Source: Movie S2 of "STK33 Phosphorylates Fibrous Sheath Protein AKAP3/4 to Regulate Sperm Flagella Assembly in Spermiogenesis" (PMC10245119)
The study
The authors found STK33 variants in men with non-obstructive azoospermia, made mice carrying matching changes by CRISPR/Cas9, and examined their fertility, sperm and testis protein phosphorylation.

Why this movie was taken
It is part of the basic description of sperm from compound mutant males. Stk33-/KI mice carry one frameshift allele (-) and one knock-in allele (KI) with a premature stop codon that mimics the human nonsense variant p.Glu446*. Stk33+/+ is the wild-type control. Sperm from the cauda epididymis were incubated in human tubal fluid medium with 10% fetal bovine serum at 37 °C, diluted, and recorded by a computer-assisted sperm analyzer (IVOS II). No fluorescent marker is described; the image is greyscale, with bright objects on a dark background. The genotype is printed at top left: the first frame is labelled Stk33-/KI and the last Stk33+/+, so the two recordings appear one after the other. No clock or scale bar is visible; frame interval and scale are not given.

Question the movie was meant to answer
How do sperm from Stk33-/KI and wild-type males compare in their movement?

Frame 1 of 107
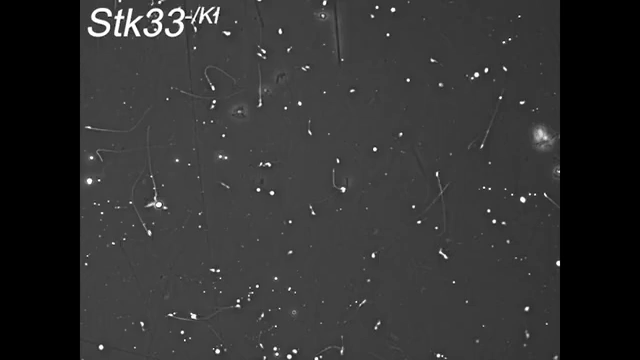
These are mature sperm from the cauda epididymis of a Stk33-/KI male; most recognisable ones are a small head carrying one long flagellum. In a normal mouse sperm, dynein motors on the flagellum's microtubule core (the axoneme) slide neighbouring doublets in turn, so bends travel toward the tip and push the cell forward. Mitochondria wrap the midpiece, while outer dense fibres and, further back, the fibrous sheath stiffen the tail. The fibrous sheath also anchors signalling and ATP-making enzymes. In other work STK33 is required for spermatid differentiation, and male mice without it are sterile with malformed, immotile sperm (PMC11842024), so the comparison asks whether tails built without normal STK33 can still beat and propel the cell.

Recognisable sperm are sparse here. Some have long, thin, nearly straight or gently curved tails, while others have a hooked or sharply angled flagellum or only a short visible stub, which suggests abnormal assembly, although a tail tilted out of focus can also look short. A few tails, including a straight one crossed by a headed sperm, end with no visible head, so heads and tails have probably come apart in some cells. Many compact bright bodies have no visible tail; they are probably a mix of detached heads, shed cytoplasm, immature germ cells and debris, which this contrast cannot separate. A single frame cannot tell a stalled tail from one caught mid-beat, so motility remains open until later frames.

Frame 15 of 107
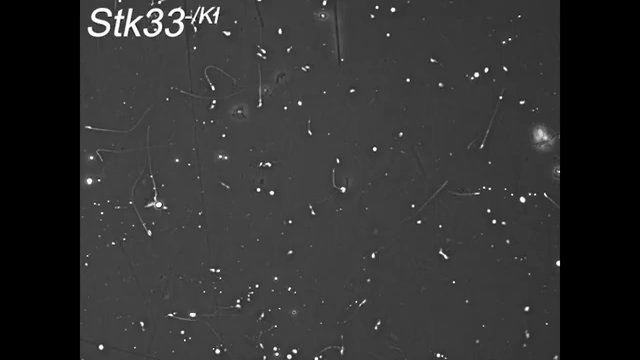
Most of these Stk33-/KI sperm are not beating. The hooked, angled and nearly straight tails noted earlier keep the same shape and place, so those bends are held rather than caught mid-beat. Either their dyneins are not sliding the doublets effectively, or a misbuilt or dead tail cannot turn sliding into waves.

At least one cell is active. The sperm that lay across a still tail with no visible head swings its own head round by roughly a right angle between frames 6 and 10. It then flexes one way and back while its head edges forward only a short distance. Its neighbours stay put, so fluid drift does not explain this. Its axoneme can still generate bends, but so far they turn the cell more than they advance it. Its tail showed most of a normal length in frame 1, so it is not severely shortened; once the cell moves, the faint distal part drops out of this compressed recording, and wave propagation cannot be judged. Near the lower left, another flagellum straightens while its head barely shifts, probably weak beating by a tethered cell. Motility here is therefore rare rather than absent.

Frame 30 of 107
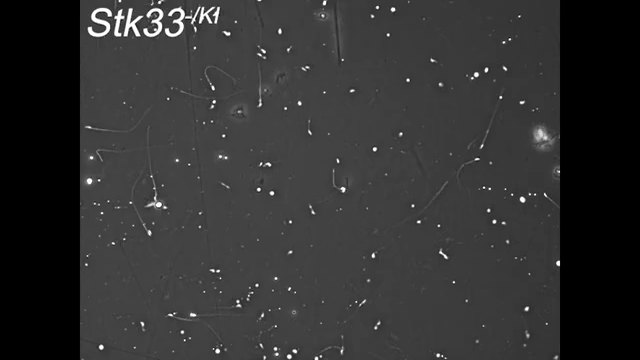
The one clearly active Stk33-/KI sperm keeps bending, but mostly turns itself from side to side. Its head swings sharply by frame 17, rotates further more slowly until about frame 25, then flips back by frame 30 as the proximal flagellum bends the opposite way. Bending in both directions means dyneins on opposing sides of the axoneme can still take turns driving it. The cell needs ATP for this, so it is alive. Since frame 1 the head has covered about one and a half tail lengths of path, yet it ends up only about half a tail length from where it started. Probably the bends are too large near the head, or fade before they can push the cell; the distal tail is too faint here to tell which.

The hooked and straight neighbours hold their shapes, so their stillness now looks lasting. The headless tail beside the active sperm shows over more of its length only because faint detail sharpens across the recording, not because it beats. Toward the lower left, a sperm rocks its head by about a head length and back between frames 14 and 25 while neighbouring bodies stay fixed. It is probably beating while held.

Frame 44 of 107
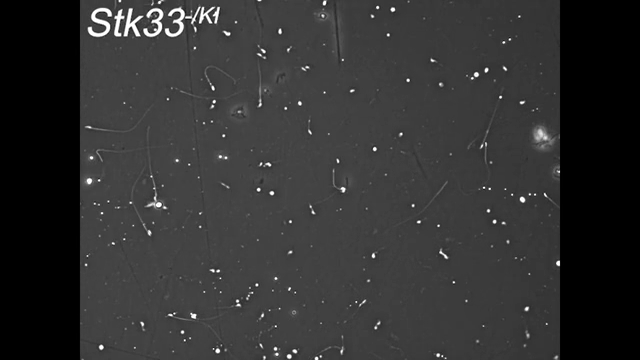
The active Stk33-/KI sperm is still spending its beat on turning. Its head moves outward with the anterior tail nearly straight by frame 35, dips as the tail arches by frame 37 and swings back by frame 39. It then turns roughly a right angle by frame 42, so it ends beside a neighbour's head, only a short way from its frame 30 position, although the head has covered about three times that distance on the way.

More of its tail shows again: it loops back at frame 37 and curves behind the head at frame 44. Bending is therefore not confined to the region near the head. Probably the bends are too deep or poorly timed to give steady thrust, though these sparse frames cannot trace a wave to the tip.

At lower left, the held sperm rocks its head a second time, peaking near frame 36, about sixteen frames after the first rock, as its tail changes curve. A repeated stroke strengthens the case for beating by a tethered cell. The hooked and straight tails elsewhere remain still.

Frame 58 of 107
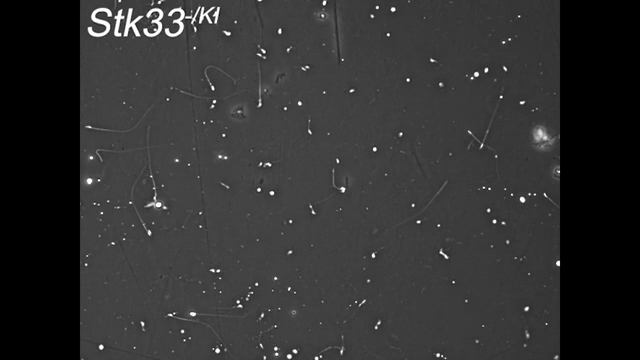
The active Stk33-/KI sperm now makes modest headway instead of only turning. Its head crosses the neighbour's head between frames 44 and 51, then keeps moving outward on the far side through frame 58, with its own tail trailing across that neighbour. The advance is only about a quarter of a tail length, but it shows that this axoneme can produce some thrust.

The tail is gently curved at frame 53, sweeps into a broad arc at frame 56, and has a straighter front part by frame 58, so active bending extends well behind the head. This makes a beat that fades near the head less likely. Probably bends do pass along the tail but are poorly balanced, so direction and thrust vary from stroke to stroke; contact with the neighbour could also guide the cell.

At lower left, a flagellum straightens while its head stays nearly in place, again fitting tethered beating. The other recognisable sperm remain still.

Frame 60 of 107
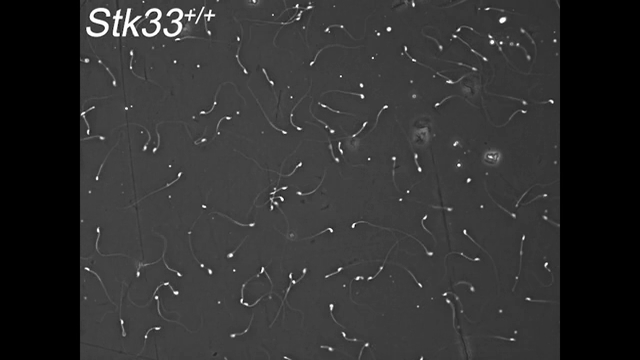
The recording has switched to the Stk33+/+ control, so these are different cells from a different male rather than mutant sperm recovering. Wild-type spermatids have built far more recognisable sperm here: most bright heads continue into a long flagellum with smooth curves, some C-shaped and some S-shaped. S-shapes, with opposite bends along one tail, are what a travelling wave would look like at one instant, but motility still has to be shown by later frames.

Several tails carry a second bright swelling a short way behind the head, probably a cytoplasmic droplet near the end of the midpiece. Such droplets are common on cauda sperm in mice and are not by themselves a defect.

Compact bodies without tails make up a much smaller share than in the mutant, which supports poor sperm production or assembly in Stk33-/KI males. The difference in density is weaker evidence, because the dilutions are not given.

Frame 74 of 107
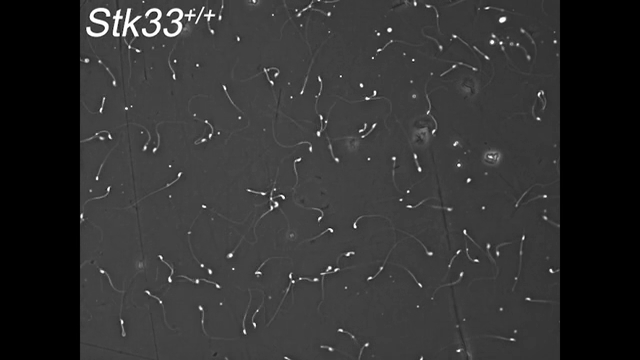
Many Stk33+/+ sperm turn their beat into forward travel. Near the head-to-head cluster at the centre, at least three cells advance head first by roughly a third to two-fifths of a tail length. One reaches the cluster by about frame 72 and then stays there, probably held by contact with the other sperm. As these cells move, their tails pass between C- and S-shapes and the bend behind the head reverses. This supports the travelling-wave reading of the earlier S-shapes, though the frames are too sparse to follow one wave to the tip. Probably dyneins on opposite sides of the axoneme alternate in a balanced way, so side-to-side swings largely cancel and thrust adds up. The lone active mutant sperm mostly turned.

Not all wild-type sperm swim. One beside the cluster flexes its tail with its head nearly fixed, as if tethered, and several others keep the same curve, so stillness alone is not a mutant trait. The difference is how many cells beat and advance.

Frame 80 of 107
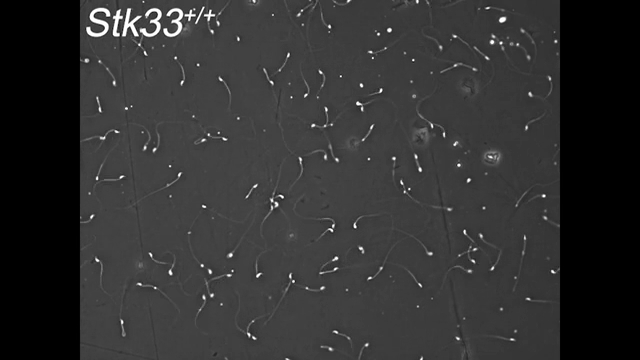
Several Stk33+/+ sperm continue to swim head first, so progressive motility is shared by many cells here. At least three advance by roughly a quarter of a tail length in these six frames; one crosses a neighbour toward the lower right, and two others draw up beside still cells near the centre. The active mutant needed about fourteen frames for a similar gain, though this comparison holds only if both recordings play at the same rate.

Turning itself is not a mutant trait. Right of centre, one wild-type sperm swings its front by about a right angle by frame 77, then partly back by frame 80, yet its head gains ground both times. Its dyneins probably alternate sides quickly enough that one swing offsets the next, leaving net thrust. The contrast drawn earlier is therefore one of degree: how much of each beat becomes progress.

Several long-tailed neighbours remain still, which argues against fluid flow carrying the swimmers.

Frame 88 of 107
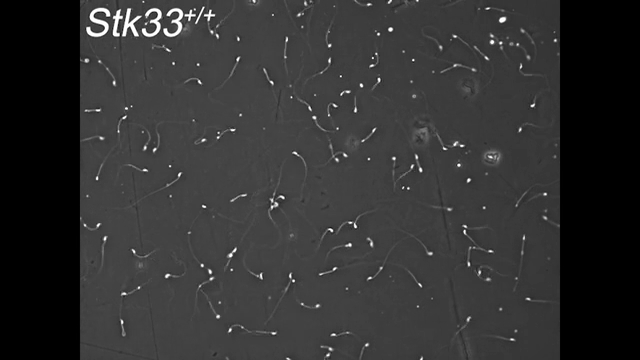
Stk33+/+ sperm keep progressing, so forward swimming is sustained rather than a brief burst. The cell right of centre gains about a quarter of a tail length: its front leans one way at frame 80, the tail bends the opposite way by frame 85, and both small particles beside it are left behind. That fits alternating dynein activity adding up to thrust, not drift. Near the debris to its upper right, another sperm travels a similar distance, past a compact body. A third runs up to a still neighbour. Below the central cluster, a sperm sweeps its tail from one side to the other while its head stays fixed, so a beating axoneme gives little travel when the head is held, probably by adhesion.

Also below the cluster, one flagellum bends sharply behind the midpiece at frame 85, then relaxes into a shallow curve by frame 88. An active axoneme can therefore make a sharp angle and release it. A held angle is not unique to the mutant, however: to the upper left of the cluster, one wild-type sperm keeps a tight hairpin tail and does not move. Such cells are a small minority here, whereas most angled mutant tails held theirs.

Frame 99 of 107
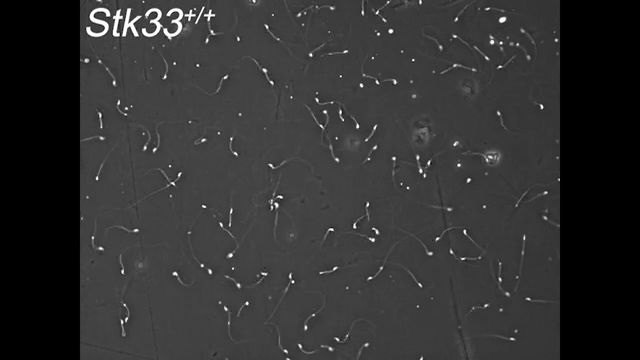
Many Stk33+/+ sperm keep swimming, and one now gives better evidence that bends travel along its tail. Just above the central cluster, this cell has a broad bend close behind its head at frame 88. That bend lies a little farther back by frame 93, and by frame 97 a sharp opposite bend has formed near the head while a bend of the original kind lies farther back still. Dynein activity probably switches sides near the base as earlier bends move tipward, although these frames cannot follow one bend continuously. The head also moves forward, by roughly a third of a tail length.

To the left of the cluster, two more sperm advance as their fronts swing from side to side. Above them, another runs up beside a still neighbour. The cluster's heads stay fixed, but the sperm that swam into it earlier is still beating: its tail, hanging below the cluster, changes from S-shaped to nearly straight. This cell could travel before it was caught, so its halt is a matter of attachment, not motor failure.

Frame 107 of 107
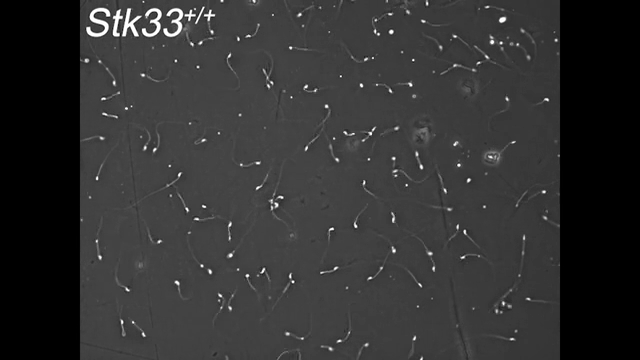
Stk33+/+ sperm keep swimming to the end of the recording, so many axonemes are sustaining a propulsive beat. In the cell followed above the cluster, the sharp bend stays close behind the head through frame 104 and opens by frame 107, while the head turns down toward the cluster and gains about a third of a tail length. A bend that lingers near the head is not itself moving tipward, so the wave in this cell is seen only in part. To its left, another sperm swings its front downward by frame 101, then back by roughly a right angle by frame 107, and keeps advancing, its tail curving round behind it. A temporary imbalance between opposing dyneins could produce such swings, though surface contact could too. Right of the cluster, one sperm advances away from a neighbour whose head stays fixed while its tail changes shape, consistent with tethering.

Across the two recordings, wild-type sperm are mostly well formed and many progress, whereas Stk33-/KI sperm are sparse, mostly still and often bent, with one clear swimmer. That fits faulty tail construction without normal STK33, but single fields cannot separate structural failure from poor energy supply, altered signalling or cell death.

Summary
A mouse sperm swims when dyneins slide the axoneme's microtubule doublets on alternating sides, sending bends along the tail. The movie compares sperm from two males; frame interval is unknown, so times are frame numbers.

In the Stk33-/KI recording (frames 1 to 59), recognisable sperm are sparse among many compact bodies without visible tails, and a few tails have no visible head. Most hold straight, hooked or angled tails unchanged. One clearly active sperm swings its head from side to side through frame 44, then advances about a quarter of a tail length by frame 58. At least one other rocks its head twice while held in place, so it is probably beating.

At frame 60 the Stk33+/+ control begins. Most sperm have long, smoothly curved tails. Many advance head first through frame 107 as their bends reverse, and between frames 88 and 97 one forms a new opposite bend near the head with an earlier-type bend farther back, as a travelling wave would, although the new bend then lingers near the head. Some wild-type sperm stay still or beat while tethered, including one that swims into a cluster and is caught there.

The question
Stk33-/KI sperm move far less than wild-type sperm: most are still (frames 1 and 44 show the same held tails), and the one clear swimmer mostly turns (15–44) before modest progress (44–58). Its head covers about two and a half tail lengths of path yet ends only two thirds of a tail length from its start. Many Stk33+/+ sperm progress in similar spans (60–74, 74–88, 88–107).

The movie answers the comparison clearly for these two fields, but only partly for the genotypes. It shows one field per genotype, without speeds, counts or a vitality test, and with unequal cell density. In the companion recording, Stk33KI/KI sperm have long tails and many swim, so the knock-in allele in two copies does not stop motility; replacing one copy with the frameshift allele is probably what takes function too low. The movie also cannot show why mutant sperm stall: misbuilt tails fit best, but energy failure, altered signalling or cell death remain possible.

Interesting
First, the active mutant sperm bends both ways and well behind its head, yet mostly turns. Its motors probably work while bend size or timing is unbalanced. Confidence is low from one cell; high-speed waveform tracking of many motile mutant sperm would test it. Some doses of an STK33 inhibitor appear to impair mouse sperm motility without shape defects (PMC11842024), so control of the beat may be affected separately from assembly.

Second, most angled mutant tails hold their bends, whereas a wild-type tail bends sharply at frame 85 and relaxes by frame 88. One wild-type sperm also holds a hairpin from frame 60 to 107, so a held bend is commoner in the mutant rather than unique to it. Mutant tails may be structurally fixed, or simply dead or lacking ATP. I am confident of the stillness, not the cause. Vitality staining, ATP reactivation of demembranated sperm and electron microscopy of the axoneme and fibrous sheath would separate these.

Third, tailless compact bodies make up a larger share in the mutant. They could be detached heads, shed germ cells or cytoplasm, implying weak head–tail attachment or disturbed spermatid release. Tails without visible heads favour some detachment, and round spermatids appeared in the epididymis of mice given a long, high dose of an STK33 inhibitor (PMC11842024), so both may contribute. Confidence is moderate in the difference, low in their identity. DNA, acrosome and germ-cell staining, with testis and epididymis sections, would identify them.

